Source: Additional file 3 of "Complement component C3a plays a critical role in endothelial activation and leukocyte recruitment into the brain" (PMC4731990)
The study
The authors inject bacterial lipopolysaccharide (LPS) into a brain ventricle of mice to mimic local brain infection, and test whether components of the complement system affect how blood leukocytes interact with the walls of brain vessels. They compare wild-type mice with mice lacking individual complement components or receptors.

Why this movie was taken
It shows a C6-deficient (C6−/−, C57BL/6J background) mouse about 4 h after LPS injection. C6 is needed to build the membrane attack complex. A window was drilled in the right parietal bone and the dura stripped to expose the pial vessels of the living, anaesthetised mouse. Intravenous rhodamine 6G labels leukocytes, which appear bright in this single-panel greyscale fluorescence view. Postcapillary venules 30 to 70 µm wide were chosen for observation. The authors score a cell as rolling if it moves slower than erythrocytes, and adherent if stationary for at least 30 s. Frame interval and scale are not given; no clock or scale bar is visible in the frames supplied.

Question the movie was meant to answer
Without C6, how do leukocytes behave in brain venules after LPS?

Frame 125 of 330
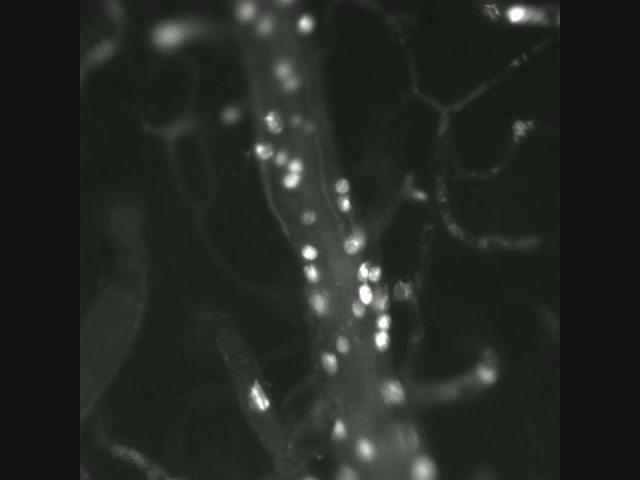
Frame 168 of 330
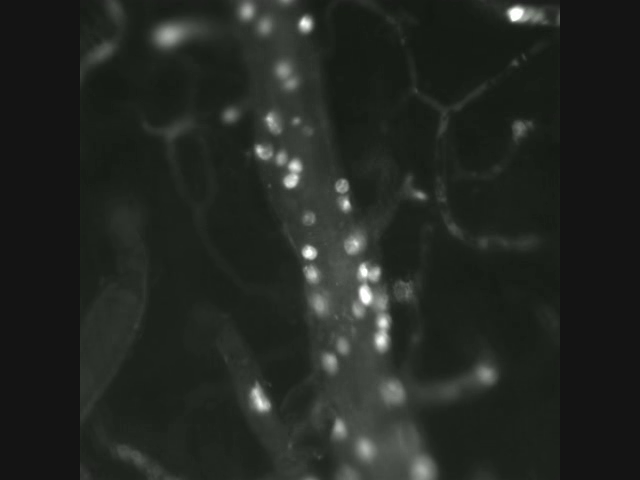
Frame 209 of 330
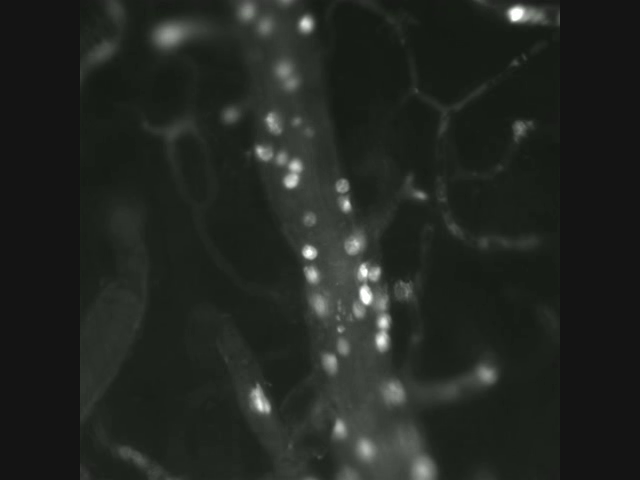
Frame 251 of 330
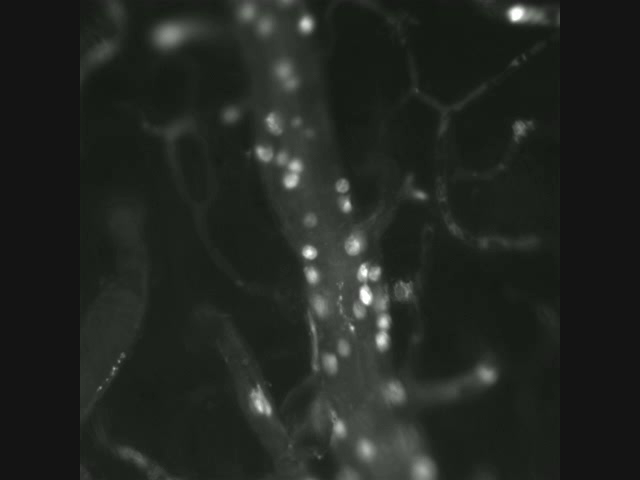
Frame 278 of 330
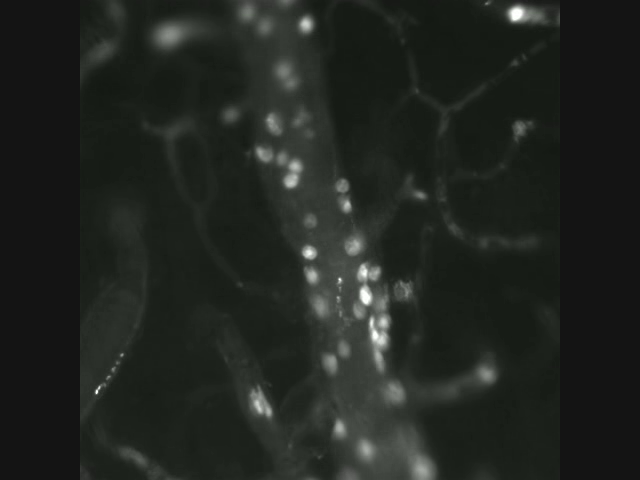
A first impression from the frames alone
The particle chain lengthens upstream, against blood flow. Frames: specks near frames 125-169 sit level with the lower part of the cluster. The string reaches further upstream by 207-216, further again by 291-300, and at 319-329 has specks well above the cluster. The downstream end stays roughly level with the cluster's lower cells. Earlier notes describe assembly and loss but not this direction of growth. Inference: one strand anchored upstream and drawn out by shear should lengthen downstream, so upstream growth suggests repeated new capture at the leading edge, spreading endothelial activation (for example von Willebrand factor release), or new anchors forming in sequence. Upstream spread of an adhesive patch without C6 would be worth knowing. Particle identity is not established, and some late upstream specks could be transient passers.

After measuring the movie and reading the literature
A beaded chain grows upstream in brain venule
In one brain vein of one LPS-treated mouse, tiny platelet-sized particles stuck to the wall one after another at positions ever further upstream, so a beaded chain lengthened against the blood flow while its beads crept slowly with the flow.

One chain, in one mouse, lengthened against the flow; two other strings did not establish the same behaviour. No available file identifies the particles or the cause, so those parts are untested.

In this C6-deficient mouse, rolling leukocytes in the main venule move toward the image bottom. The chain axis is empty until about frame 127. Beads then settle beside the lower part of the leukocyte cluster, and the uppermost persistent bead moves from about y 315 to 278 by frame 220 and to about 255 by frame 303. The tip trend (rho -0.89, block permutation p 0.0002) holds at three thresholds and without the topmost specks; in the later part alone it is weaker, -0.58 to -0.68. The beads do not travel upstream: of 36 tracks of at least three images, 23 creep downstream and 3 upstream. The chain therefore extends by new capture. The trend in individual start times is weaker (rho -0.39), because beads also keep arriving lower down. Abrupt bead onset and drift of a few pixels make focus change unlikely.

Platelet-sized beads in single file resemble platelet-decorated von Willebrand factor strings filmed with the same dye in mouse mesenteric venules. That identity is inference.

The comparisons narrow the claim. A second string in the lower-left vessel grew to near full length in two or three images, toward the side to which its beads also drifted, then vanished as a unit. This looks like one strand being drawn out, but flow there is unknown. The C3-deficient movie also has a late string, with no significant tip advance over 9-10 images and an onset blurred by focus. No string was seen anywhere in the wild-type field. With one movie per genotype, nothing can be said about C6.

Upstream growth does not prove spreading endothelial activation. One strand already in place could fill from its lower part upward, and a faint dot near the axis was there from the start, although beads later settled above it. Light and dye could have activated the wall, since strings appear late. But the wild-type movie faded equally, 13.9% against 14.4% and 16.6%, without a string. There is no unlit control.

The paper scores only leukocyte rolling and adhesion in the text and figures inspected (Figs 1, 2, 4, 5, 6). Platelet strings are known; what is left as new is the stepwise upstream lengthening of one chain in an inflamed pial venule, not found in one aimed search. Platelet and von Willebrand factor labels, a time base and intermittent illumination would settle it.

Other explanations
1. One strand already anchored upstream, decorated later from its lower part upward: about 30%. For: dot at y 284 from the start; the other two strings reach near full length in few images. Against: persistent beads reach y 255-262, about 25 px above the dot, in steps. Not excluded.
2. Illumination plus rhodamine 6G activating the wall (a cause, compatible with either geometry): about 30%. For: strings appear late in both movies that have them (i43, i78; about i92), with fluorescence fading 14-17%. Against: the WT movie fades equally (13.9%) with no string seen; onsets differ within one field; C3-/- side-branch specks are present by frame 60. No unlit control.
3. Focus or tissue movement revealing an existing chain: about 5% for the main chain; abrupt onset, bead creep and small drift argue against. For the C3-/- string, frame 295 is blurred when it first appears, so its onset is focus-confounded.
4. Unattached passers: under 5% up to about y 260; possible for y 229.
5. Leukocyte fragments or a sheared tether: about 10%. Size is compatible; a tether would lengthen downstream.

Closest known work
Nearest opened: PMC4876317 (passages): rhodamine 6G-labelled platelets on VWF strings in mouse mesenteric venules after FeCl3; platelets per string and string lifetime. Same: beaded strings, same dye, venules. Differs: mesentery, FeCl3, no upstream lengthening in the passages read. What is left as new: stepwise upstream lengthening of one unlabelled chain in an LPS-inflamed pial venule.
Also opened (passages): PMC3612042, complement assembly on endothelial VWF strings in culture, no growth direction; PMC4284388, review, strings form on endothelial stimulation and are fragmented by ADAMTS13; PMC6053440, red cells on VWF strings, no hit for upstream; PMC13294430, VWF in inflammation models, few neuroinflammatory (n = 2); PMC6823551, LPS with rhodamine 6G in mouse cerebral venules, leukocytes; PMC3074458, pial window method; PMC13155645, platelet accumulation in ionophore-treated mesenteric venules.
One search for upstream propagation and two for light effects gave no matching title or abstract.

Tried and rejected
Field-wide counts of persistent specks rose in all three movies, but most hits ring drifting leukocytes; not used as evidence. Low-threshold speck detection in the C3-/- movie was noise-dominated. Late bright specks in the WT movie are one slow leukocyte. An attempt to read flow direction in the lower-left vessel from transient specks gave too few events. The earlier draft's statement that the second string appeared almost full length at once is corrected: it took 2-3 images.

